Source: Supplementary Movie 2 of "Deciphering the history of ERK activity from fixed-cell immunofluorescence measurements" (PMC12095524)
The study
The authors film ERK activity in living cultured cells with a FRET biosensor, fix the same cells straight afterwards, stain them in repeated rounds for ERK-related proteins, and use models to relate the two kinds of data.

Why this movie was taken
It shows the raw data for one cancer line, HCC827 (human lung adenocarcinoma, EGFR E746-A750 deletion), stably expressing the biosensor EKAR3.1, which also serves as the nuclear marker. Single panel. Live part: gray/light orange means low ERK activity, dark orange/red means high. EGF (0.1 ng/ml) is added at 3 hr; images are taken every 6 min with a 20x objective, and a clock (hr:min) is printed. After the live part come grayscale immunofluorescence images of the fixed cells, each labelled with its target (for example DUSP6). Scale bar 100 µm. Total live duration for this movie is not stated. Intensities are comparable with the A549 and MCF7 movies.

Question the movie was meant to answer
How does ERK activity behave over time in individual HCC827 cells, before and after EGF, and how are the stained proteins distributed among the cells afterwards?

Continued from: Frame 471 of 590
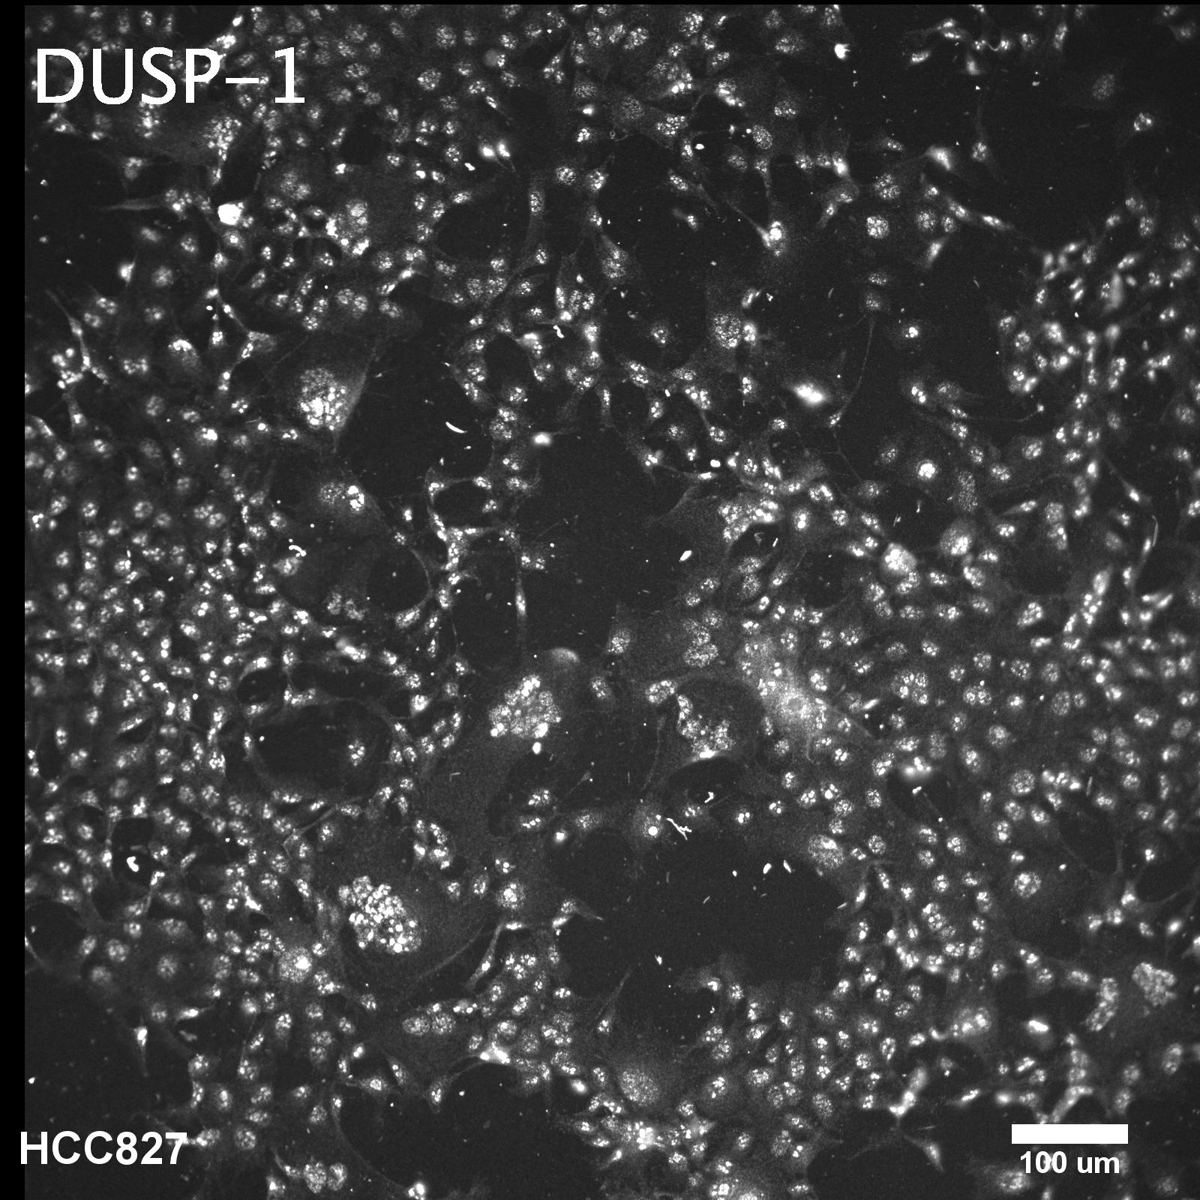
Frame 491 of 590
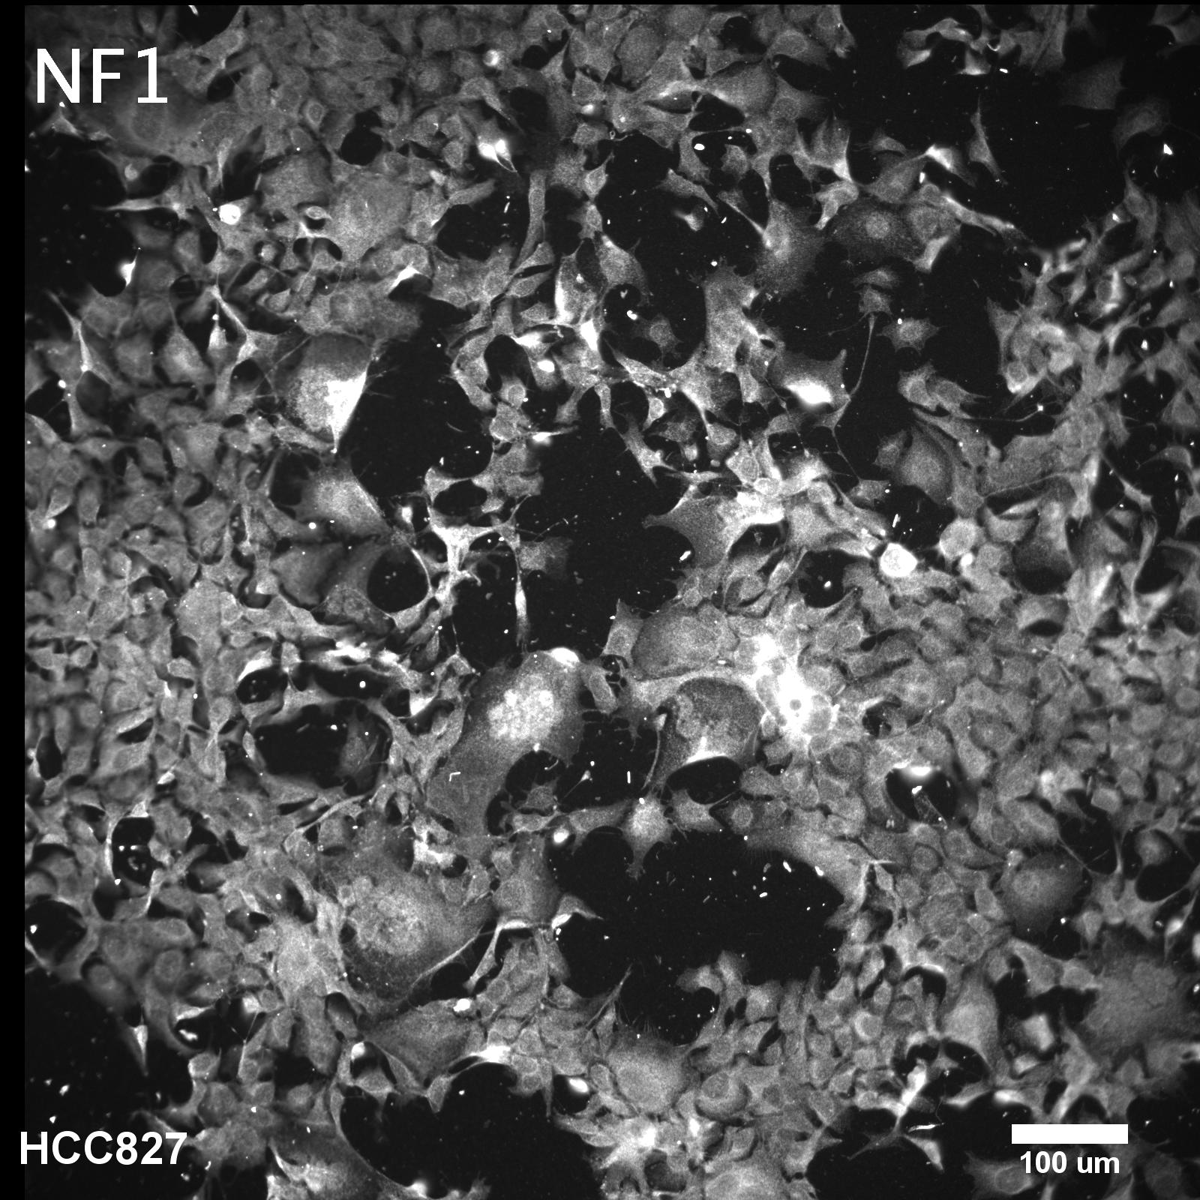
The fixed cells now show neurofibromin (NF1), a RAS-GAP that speeds GTP hydrolysis by RAS and so restrains signalling between EGFR and ERK. NF1 fills nearly every cell body at broadly similar brightness, so most cells appear to carry this brake, and its abundance probably doesn't create the ERK split. In other work, SPRED proteins bring NF1 to RAS at the membrane, and ERK-driven feedback can modify that recruitment, so regulation may matter more than amount, which this stain can't show.

The persistently low-ERK site is the most intense, tempting as an explanation for its low sensor readings. But it was also bright for pERK, Rsk-1 and GSK3b, so thickness or nonspecific binding is at least as likely.

The central giant's lobes outshine its cytoplasm despite hours of high ERK. NF1 can enter nuclei, but FOXO1 and GSK3b gave the same pattern, so general antibody binding again weakens the nuclear-pERK-retention idea I partly restored with pEGFR.

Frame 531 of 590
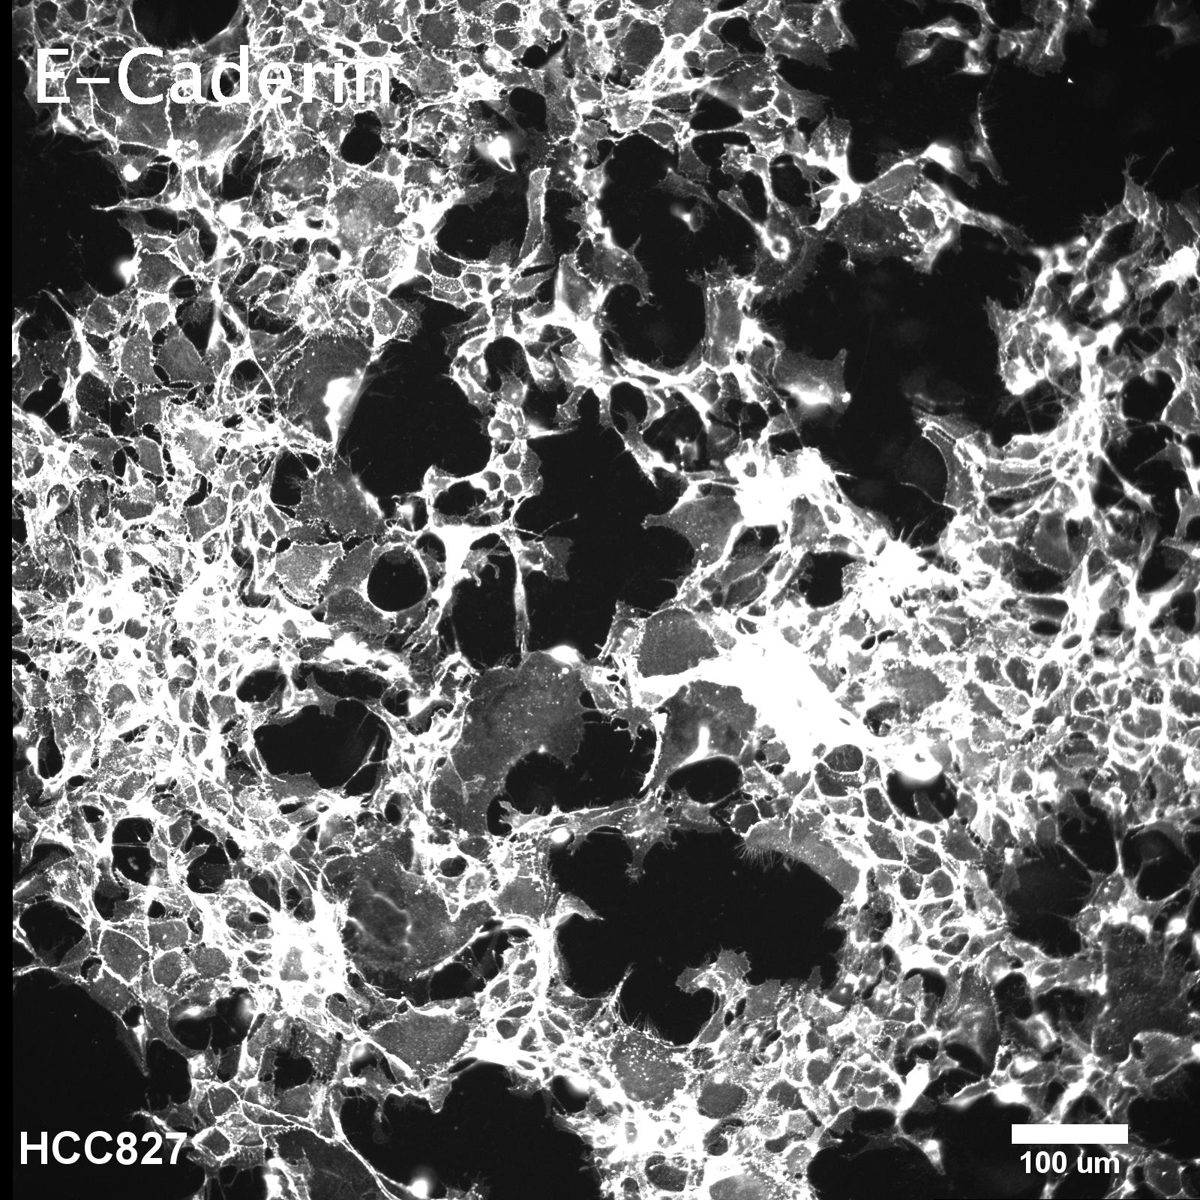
The fixed cells remain epithelial despite chronic EGFR-ERK signalling: E-cadherin, the adhesion receptor joining neighbours, outlines most cells as a dense network. In other work, sustained ERK with Fra-1 and c-Jun can promote EMT, yet abundant Fra-1 and c-Jun clearly haven't removed these junctions here. Contacts could let cells influence each other's ERK, perhaps contributing to the temporary low patch, though a stain cannot show this.

The three giants have dim, speckled surfaces, probably because little of their spread membrane meets a neighbour, so I wouldn't link low E-cadherin to their ERK. The persistently low-ERK site saturates within a broad band; piled cells or folded membrane fit, partly reviving my overlying-cell explanation.

An intervening stain shows p4EBP1, an mTORC1 output that frees eIF4E for translation. Its widespread, mainly nuclear signal is strong in the giants' lobes but also saturated at the low-ERK site, so it doesn't track ERK simply.

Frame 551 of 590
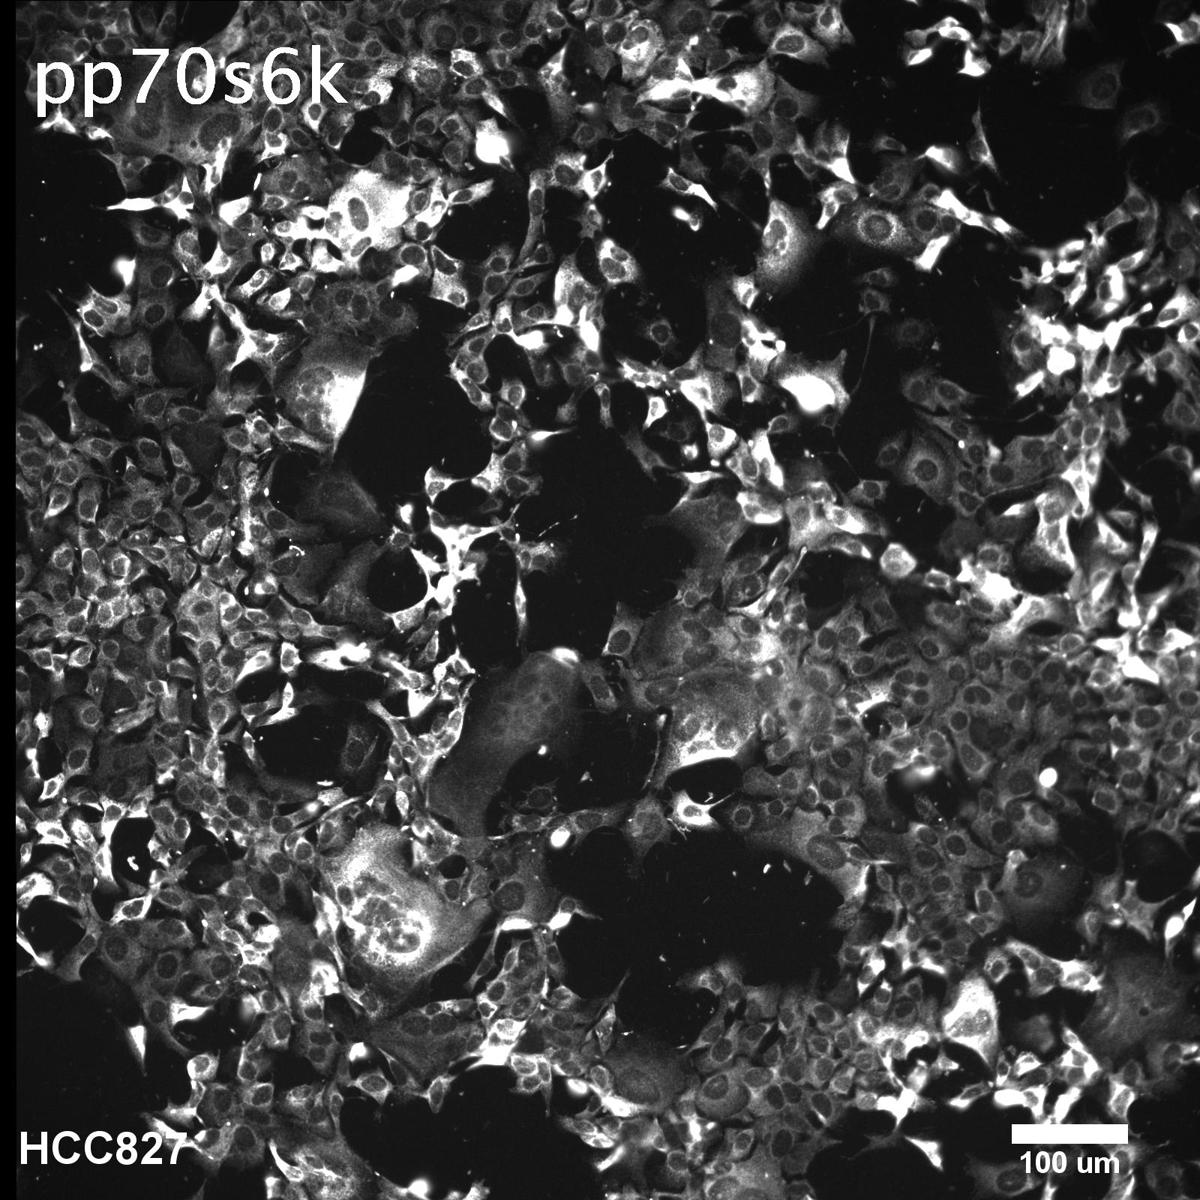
The fixed cells now report phosphorylated p70S6K, a kinase through which mTORC1 promotes ribosomal and translational output. It is mainly cytoplasmic and leaves most nuclei dark, as expected for the p70 isoform, whereas p4EBP1 looked nuclear. In other work, AKT and ERK both feed into mTORC1, and ERK can also phosphorylate S6K directly at some sites.

The giants split despite sharing long high-ERK spells: the lower-left one is intense around its lobes, while the central one is dim. ERK history alone therefore doesn't set this output; local nutrients or AKT input could differ. Spindly cells beside gaps are brightest and packed sheets more modest, so crowding may restrain mTORC1, though rounded shape also concentrates signal.

The persistently low-ERK site, saturated for E-cadherin, is now mostly ordinary, so piled cells no longer explain its brightness well unless overlying material washed off between staining rounds.

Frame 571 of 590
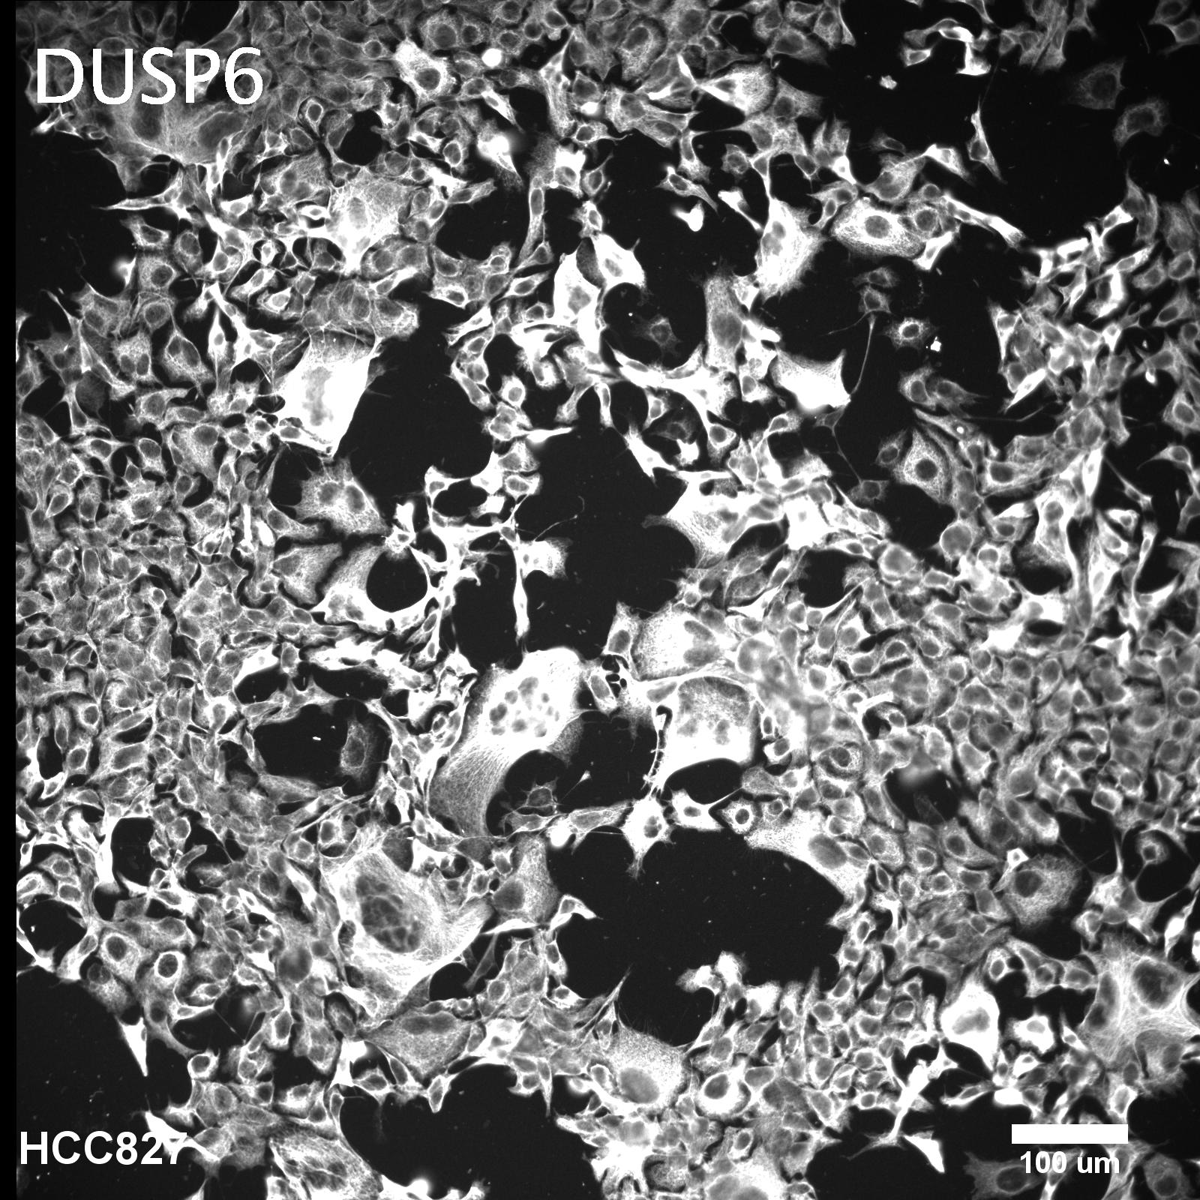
The fixed cells now show DUSP6, the ERK-specific phosphatase, which ERK induces through ETS factors. In other work its export signal keeps it cytoplasmic, where it can dephosphorylate and anchor ERK. The stain fills nearly every cell body and leaves nuclei darker, so most cells probably carry this brake under chronic mutant EGFR signalling.

The central giant is saturated around dark lobes despite hours of high ERK, so abundant DUSP6 there looks more like a product of that activity than an effective shut-off. The lower-left giant is more moderate, reversing the pp70S6K order. mTORC1 signalling can promote DUSP6 degradation elsewhere, but spindly cells bright for both argue against a general rule here.

The multilobed cell beside the central giant is also saturated despite dim pERK, fitting either strong feedback or lasting memory. However, fine fibres in the giants suggest antibody binding to cytoskeleton, which tempers my opening hope that DUSP6 brightness directly records past ERK.

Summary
Mutant EGFR probably drives RAS-RAF-MEK-ERK chronically in these cells, while feedback opposes it, and EKAR3.1 reports the current kinase-phosphatase balance. About half the nuclei were high at 00:00, nearly three quarters by 00:48, and the share then levelled off and slipped to 68%. EGF at 3 hr raised it to about 80% within 18 min and 84% at 05:12; by 07:00 it had returned near its earlier level, and it ended near 65%. Underneath, cells switched irregularly. The central giant turned high just after EGF, had low spells at 04:30-05:06 and 07:24-08:36, then stayed high to the end at 18:54. The upper-left giant was low from 12:06 to 17:36. A patch near the central gap turned low at 10:12 and broke up, while a large lobed pair stayed low. Several large cells crumpled and were lost, probably by death.

After fixation, pEGFR, Fra-1, c-Jun and DUSP6 were widespread, whereas Egr-1, c-Myc, pc-Fos and pRb marked brighter minorities. Current ERK shows best in pERK and accumulated ERK in Fra-1, though cell-cycle state, cell thickness and antibody binding blur the record.

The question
Mostly answered. ERK differs among cells before EGF and is then raised for two to three hours; most followed cells switch, about a quarter stay high and few stay low (frames 1-190). Most nuclei low before EGF turned high after it (32 of 44). No vehicle control is shown, and an unlabelled plate movement at 13:00 was followed by a smaller, brief rise, so handling may supply part of the step. The A549 movie starts with few high nuclei, supporting a raised baseline in HCC827. Egr-1 is selective (frame 211), Fra-1 nearly universal (231), pERK patchy (251), pRb strong in about a fifth (431), pEGFR on borders and in grainy cytoplasm (451), DUSP6 mostly cytoplasmic (571). In followed nuclei, pERK matches the sensor's last hour (rank correlation about 0.45) and Fra-1 its last 12 hr (about 0.4); Egr-1, c-Jun and DUSP6 follow it weakly. Very bright nuclei saturate the display and are drawn as low, so they were left out of these comparisons.

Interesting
Giant cells switch ERK across all their lobes together, and the central one is barely pRb-positive despite high ERK, Fra-1 and c-Myc. Shared cytoplasm could synchronise ERK while a polyploidy checkpoint blocks cycling, but another lobed cell, low in ERK for hours, is c-Myc-rich and pRb-positive. I am fairly confident of the pattern, less of the arrest. Lineage tracking, p53/p21 staining and EdU labelling would test it.

One large nucleus toward the lower right is intense for both Egr-1 and pc-Fos (frames 211, 371), the extreme of a field-wide link between the two. Its DNA is textured and EZH2 ordinary, so a recent ERK pulse or stress response is likelier than death, but its saturated sensor hides the pulse. Confidence is moderate. A shorter exposure of the sensor and EGR1/FOS RNA FISH would help.

Spindly cells beside gaps are often bright for pEGFR, pp70S6K and DUSP6. Free edges may release receptor and growth signalling from contact restraint, but rounded shape could concentrate every stain. Confidence is moderate for the pattern, low for the cause. Micropatterned edges and volume-normalised confocal staining, with and without E-cadherin blockade, would help.

